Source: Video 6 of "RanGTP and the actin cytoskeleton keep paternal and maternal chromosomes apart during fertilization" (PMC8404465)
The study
The authors film maternal and paternal chromosomes in living mouse eggs from around sperm entry through the end of the second maternal meiotic division, and test what determines where the paternal chromosomes are and what becomes of them.

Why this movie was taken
Instead of letting sperm fuse on their own, the authors injected a sperm head (tail removed) into each egg, within 20 µm of the maternal chromosomes. Eggs are from B6D2F1 females, with the zona pellucida softened by glutathione. They express mCherry-MBD-NLS, which binds DNA and labels both maternal and paternal chromosomes (white on grey). Four panels side by side show one example egg each; the printed heading is the authors' name for that egg's behaviour class. Arrowheads mark paternal chromosomes, as the printed key says. Frames are 2.5 min apart; the caption gives time relative to anaphase onset, but no clock or scale bar is visible in the frames supplied. Imaging began within 40 min of injection.

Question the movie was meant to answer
Where do paternal chromosomes go, relative to the maternal ones, when they start close to them?

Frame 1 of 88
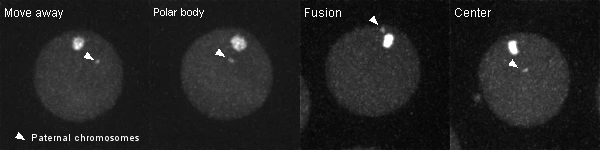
Each egg is a mature mouse oocyte, normally held at metaphase of meiosis II with its spindle beneath an actin-rich cortex. In ordinary fertilization, sperm PLCζ triggers calcium oscillations that release this arrest. The sister chromatids then separate, one set leaving in the second polar body and the other staying to form the maternal pronucleus. Sperm usually fuse away from the spindle, which keeps the paternal genome clear of this very asymmetric division. Injecting a sperm head within 20 µm of the maternal chromosomes removes that spacing, so the experiment asks whether the paternal set is captured by the spindle, expelled or carried inward.

At this point all four eggs still have a single undivided maternal mass near the cortex, consistent with metaphase II and with no sign of anaphase. MBD labels it as a compact bar in the "Fusion" and "Center" eggs and as a rounded, ring-like cluster in the other two, probably the same plate seen face-on. The paternal DNA is a small, faint spot, probably still tightly packed sperm chromatin that the probe reaches poorly. It is separate from the maternal DNA in every egg, lying at the egg's edge beside the plate in "Fusion" but toward the interior in the others.

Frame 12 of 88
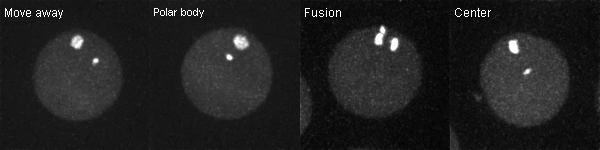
The eggs have begun exposing the paternal DNA. In all four, the paternal spot has become larger and much brighter under MBD, while the maternal signal in the face-on eggs has hardly changed, which argues against a simple exposure difference. In other work, egg cytoplasm strips protamines from sperm chromatin and replaces them with maternal histones; that remodelling probably opens the methylated DNA to the probe here. The opening image is held as a freeze, so the change falls in the last frames, about 5 min if none are skipped.

The "Fusion" egg has also released its metaphase arrest. Its sister chromatids have separated into two parallel sets lying side by side under the cortex, as expected for an MII spindle still parallel to the surface. The paternal DNA now abuts the nearer set, though contact alone does not show merging. The other maternal masses remain single; in the two face-on eggs, early separation along the line of sight could be hidden. Their paternal DNA has barely moved.

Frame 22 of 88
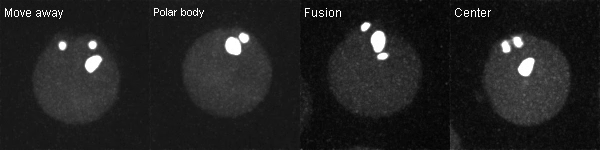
All four eggs have now left metaphase arrest, or appear to have, but not in step. Sister chromatids separate early in this interval in "Move away" and only at its end in "Center". "Polar body" seems to divide too, although its enlarged paternal mass overlaps one maternal set and may hide it.

In every egg, the paternal chromatin has swollen into the largest DNA mass, consistent with protamine loss and decondensation, though saturation may exaggerate its size. In "Center" this happens while the maternal plate is still intact, so swelling does not require maternal anaphase.

The "Fusion" spindle has rotated from nearly parallel to the cortex to nearly radial, carrying one maternal set to the egg margin, probably into the forming polar body, and the other inward. The paternal mass lies between them, having lost contact with the outer set and come against the inner one. Spindle rotation probably brought it there, but contact is not yet merging. The "Move away" sets remain side by side.

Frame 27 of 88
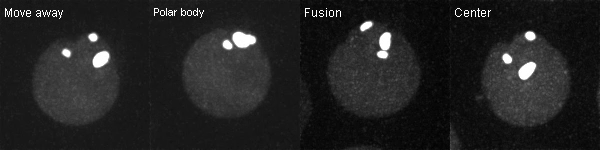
The anaphase spindles are now turning from parallel toward radial, committing one maternal set to the forming polar body and the other to the egg. In "Move away" the sets tilt with almost no extra separation, so this is mainly rotation. "Center" elongates and rotates together. In both, one set reaches a cortical bulge beside a notch in the surface, probably the ingressing furrow, while the other moves inward. In other work, furrow ingression and the pull of polarized cortex on both chromatid sets make the parallel spindle unstable, so it tips (PMC8448345).

The "Move away" paternal DNA starts outward during this rotation, going from about half to nearly three quarters of the egg radius beside the set that is leaving. The same cortical pull may act on it.

The "Polar body" egg is confirmed as dividing: a small maternal set emerges from behind the paternal mass and separates from it. The paternal DNA shifts outward against the other set, probably drawn into the same protrusion, though no completed extrusion is visible.

In "Fusion", the paternal mass narrows and shortens, possibly recondensing. It stays against the inner set, but a thin seam reappears after brief overlap, so they have not merged. The paternal DNA in "Center" remains deeper, apart from both sets.

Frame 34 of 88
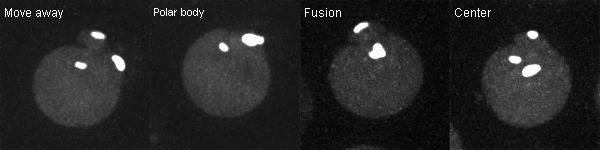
The "Move away", "Fusion" and "Center" eggs are pinching off second polar bodies: a necked bulge now encloses one maternal set in each, while the set to be kept lies inside the egg. The paternal chromatin is recondensing in every egg: its outline shrinks by about a third in "Move away" and less in "Center", and the masses containing it in the other two also contract. The paternal fates now diverge.

In "Move away", the paternal mass completes its trip to the egg margin beside the polar body, turns, and bends along the surface, then slows. This takes it away from both maternal sets. In other work, sperm chromatin organizes a cortical actin cap and cone (PMC2746308), and chromatin is attracted to cortex polarized through RanGTP (PMC8448345), so an actin-driven pull is plausible, though actin is not labelled.

In "Fusion", the seam disappears early and stays absent as the paternal and retained maternal chromatin compact into one lobed mass. The sustained joint reshaping favours true association, although saturation could hide a boundary.

The "Polar body" paternal mass remains with the outer maternal set as the inner one recedes, but separation from the egg is still unproven. In "Center", the inner set nears the narrowed paternal mass without touching it.

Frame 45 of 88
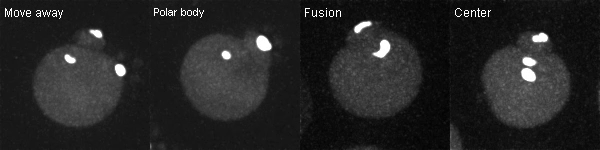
The "Polar body" egg is now cutting its paternal genome off from the cytoplasm. The paternal DNA and outer maternal set move outward together, and late in the interval a notch deepens between them and the retained set, leaving both in a bulge. The anaphase spindle's furrow has probably formed on the inner side of the paternal chromatin, so its position decides the fate. The bulge still looks broadly joined to the egg, so abscission is unproven.

In "Move away", the paternal mass slows and compacts at the cortex while the retained maternal set drifts the other way, widening their separation.

In "Fusion", the joint mass flattens, then turns and stretches into a curved body without a seam reappearing, strengthening the case for true association.

In "Center", the retained maternal set swings into line between polar body and paternal DNA, perhaps as the midzone reorients. The two come almost into contact, yet a thin gap remains at the end, so proximity alone has not joined them.

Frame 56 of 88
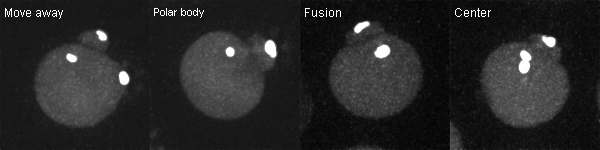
The "Polar body" egg is now closing off its second polar body with the paternal genome inside. The cleft deepens mostly early in this interval from both sides of the neck, and the neck then dims at its sides, probably as the contractile ring squeezes cytoplasm out. A brighter strand along the neck's axis still runs between the retained set and the expelled chromatin at the end, perhaps cytoplasm around the spindle midzone, so abscission is probably unfinished. The outer maternal set protrudes as a small knob from the larger paternal mass, so the two are lying together rather than blended.

In "Fusion", the curved joint body gradually shortens into one smooth oval, as expected if a shared chromatin mass is compacting.

In "Center", the gap closes around mid-interval as the paternal mass moves outward to the retained maternal set. A waist persists, so this is contact without demonstrated merging.

The "Move away" paternal DNA stays cortical, creeping slightly farther from the polar body. No egg shows an expanded pronucleus, so the chromatin is still compact after anaphase.

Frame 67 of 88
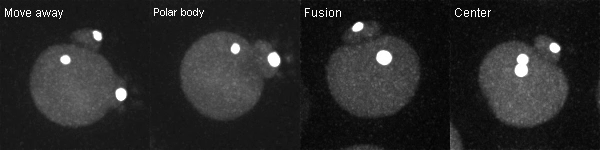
The chromatin inside all four eggs is rounding up, as expected when telophase masses become enclosed as nuclei, although the envelope itself is unlabelled. The retained maternal set in "Move away" changes from oval to nearly spherical, mostly by mid-interval, and the polar-body chromatin in "Fusion" and "Center" compacts. In those two eggs the chromatin inside the egg then begins to expand in the last 10 min or so: the "Fusion" sphere and the larger "Center" sphere each gain about a third in outline area. That probably marks the first import-driven swelling, earlier than in the other two eggs, whose masses stay compact.

In "Fusion", the joint mass becomes one smooth sphere, suggesting that both genomes are being packaged together. In "Center", the touching sets instead round into two unequal spheres with a persistent waist, the larger paternal. Probably each is getting its own envelope, so contact has not become merging.

The "Move away" paternal mass slides farther along the cortex, then nearly stops. The surface around it now bulges beyond the egg's contour, resembling a fertilization cone and supporting cortical actin involvement. In "Polar body", the paternal DNA stays in the bulge while the retained set remains alone inside the egg.

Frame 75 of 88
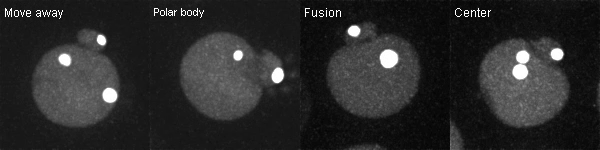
The eggs are moving from telophase into early pronuclear formation, though not in step. Over about 20 min the "Fusion" joint mass, both "Center" masses and both "Move away" masses inside the egg enlarge by roughly a quarter to a half in outline area while becoming or staying round. This fits newly enclosed nuclei importing protein, including the NLS-bearing probe, although saturation hides any internal structure. The polar-body chromatin of "Center" and "Fusion" enlarges too, by over a third, so expelled maternal sets can also build swelling nuclei.

In "Move away", the cortical bulge flattens early, then the paternal mass moves steadily inward while swelling. This resembles fertilization-cone regression, in which the flattening cone and its actin carry the male pronucleus inward (PMC7864974); its RanGTP signal to the cortex may weaken as it becomes enclosed. The earlier outward trip was therefore temporary, keeping the paternal genome in the egg.

"Fusion" keeps one larger sphere, consistent with a shared nucleus. In "Center", the spheres' waist narrows until they barely touch, strengthening the case for separate nuclei.

In "Polar body", neither the retained nor the expelled DNA grows clearly. The paternal DNA is carried partway around the egg, mostly along with its whole bulge, and does not return to the egg.

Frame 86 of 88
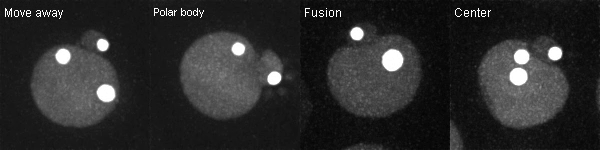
The eggs are building pronuclei, and the paternal genomes' fates now look settled. The "Fusion" sphere widens fairly steadily by nearly a fifth without splitting, as expected for one shared nucleus. Its polar-body chromatin widens too, by about a tenth, and the polar-body nuclei in "Center" and "Move away" also grow, so swelling is not confined to the egg's cytoplasm. Brightening under saturation could exaggerate these sizes.

In "Center", the larger, presumably paternal, sphere moves inward early and a clear gap opens and persists. The two nuclei were therefore touching, not joined. In "Move away", both nuclei round and enlarge by about half in outline area, the paternal one staying larger, as is usual for mouse male pronuclei; its inward travel slows to a small drift, still near the cortex.

The retained maternal nucleus in "Polar body" now swells too, the last to start, and gains about three quarters in outline area. The expelled DNA rounds up but hardly grows, ending about as large as that nucleus, with paternal and outer maternal parts no longer distinguishable, perhaps through overlap. Starting close to the maternal chromosomes thus permits two separate pronuclei, one combined nucleus, or paternal loss.

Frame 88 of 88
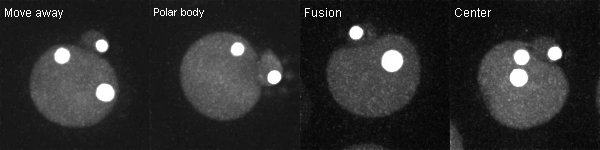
The eggs are in early pronuclear formation, and no nucleus changes place over these last 5 min or so. The nuclei inside the eggs go on swelling slowly at about their earlier pace, by a few percent to a tenth in outline area, as expected for continuing import; the expelled DNA in "Polar body" does not.

The arrangements hold: "Fusion" keeps one large nucleus, "Center" keeps a gap between its two, "Move away" keeps its paternal nucleus near the cortex, and the "Polar body" egg keeps only its maternal nucleus, with the expelled DNA still outside.

These outcomes probably depend on whether the paternal chromatin was outside the furrow, against the retained maternal set, or clear of it when envelopes formed. That would explain why sperm normally entering away from the spindle is protective. The movie ends before pronuclei would meet near the egg centre, and one egg per class cannot show how often each fate occurs or whether a combined nucleus supports development.

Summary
A mouse egg completes meiosis II very asymmetrically, expelling one set of sister chromatids and keeping the other. Counting from the end of the opening freeze (about frame 10) and assuming no skipped frames, paternal chromatin brightens and swells within about 30 min, probably through protamine loss, then recondenses by a third to a half by about 75 min (frame 40). Meanwhile the eggs enter anaphase, "Fusion" first (by frame 12) and "Center" last (frame 22). By 40–60 min (frames 27–34) the sets lie radially, probably through spindle rotation, and polar bodies bulge out in three eggs. "Polar body" follows at about 90–115 min (frames 45–56), carrying its paternal DNA outward. In "Fusion", paternal and retained maternal chromatin become one mass; in "Center" they only touch; in "Move away" the paternal mass goes to the cortex and along it. Chromatin rounds by about 140 min (frame 67). Nuclei inside the eggs start enlarging at about 135 min in "Fusion" and "Center" and last, at about 165–170 min, in "Polar body", and are still growing at 195 min (frame 88), consistent with import into new pronuclei. Polar-body nuclei grow too in three eggs; the expelled paternal-maternal mass hardly does.

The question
Paternal chromosomes starting near the maternal ones took four routes: to the cortex away from both maternal sets and then partway back in, out in the second polar body, into one mass with the retained maternal set, or inside the egg beside that set as a separate nucleus. The movie answers this clearly as a range of outcomes. Frames 27–56 show the fates diverging; frames 75–88 show them holding. It answers only partly in mechanism and not at all in frequency: spindle, actin, membrane and envelope are unlabelled, and each class has one egg. Abscission and a shared envelope in "Fusion" are therefore inferred, the latter from a single sphere that never splits.

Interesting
1. Starting depth did not predict fate. The "Fusion" paternal DNA began at the egg's edge yet was kept; the "Polar body" DNA began deeper yet was expelled. Starting distance may count: in projection the DNA lay about 0.3–0.4 egg radii from the maternal mass in those two eggs and about 0.6 in the two whose genomes stayed apart. Spindle rotation and furrow position may then decide which way it goes. Moderately sure of the positions, since depth along the line of sight is hidden; unsure of the rule with one egg each. Test by injecting at measured 3D positions with labelled microtubules, or by blocking rotation.

2. The "Move away" paternal mass went to the cortex, which bulged, then returned inward while swelling. RanGTP-driven actin may draw and hold chromatin there until an envelope weakens the signal. The path is clear; the mechanism is a guess. Actin involvement gains support from another movie of this study, where a control egg shows a similar trip but the one egg given latrunculin B shows no bulge, no spindle rotation, and paternal DNA that stays near the maternal sets. Test with actin and envelope markers, dominant-negative Ran, or Arp2/3 or formin inhibition after polar body formation.

3. The expelled DNA in "Polar body" kept nearly the same size over the last 50 min while the retained nucleus roughly doubled in outline area, ending equally large. Yet the maternal sets in the other three polar bodies grew by more than half, so polar-body cytoplasm alone does not prevent swelling. The expelled nucleus may simply be late, as its egg is, or the shared small cytoplasm may be limiting. Fairly sure of the difference, though saturation affects size. Test with longer, unsaturated imaging, an import reporter and lamin staining.

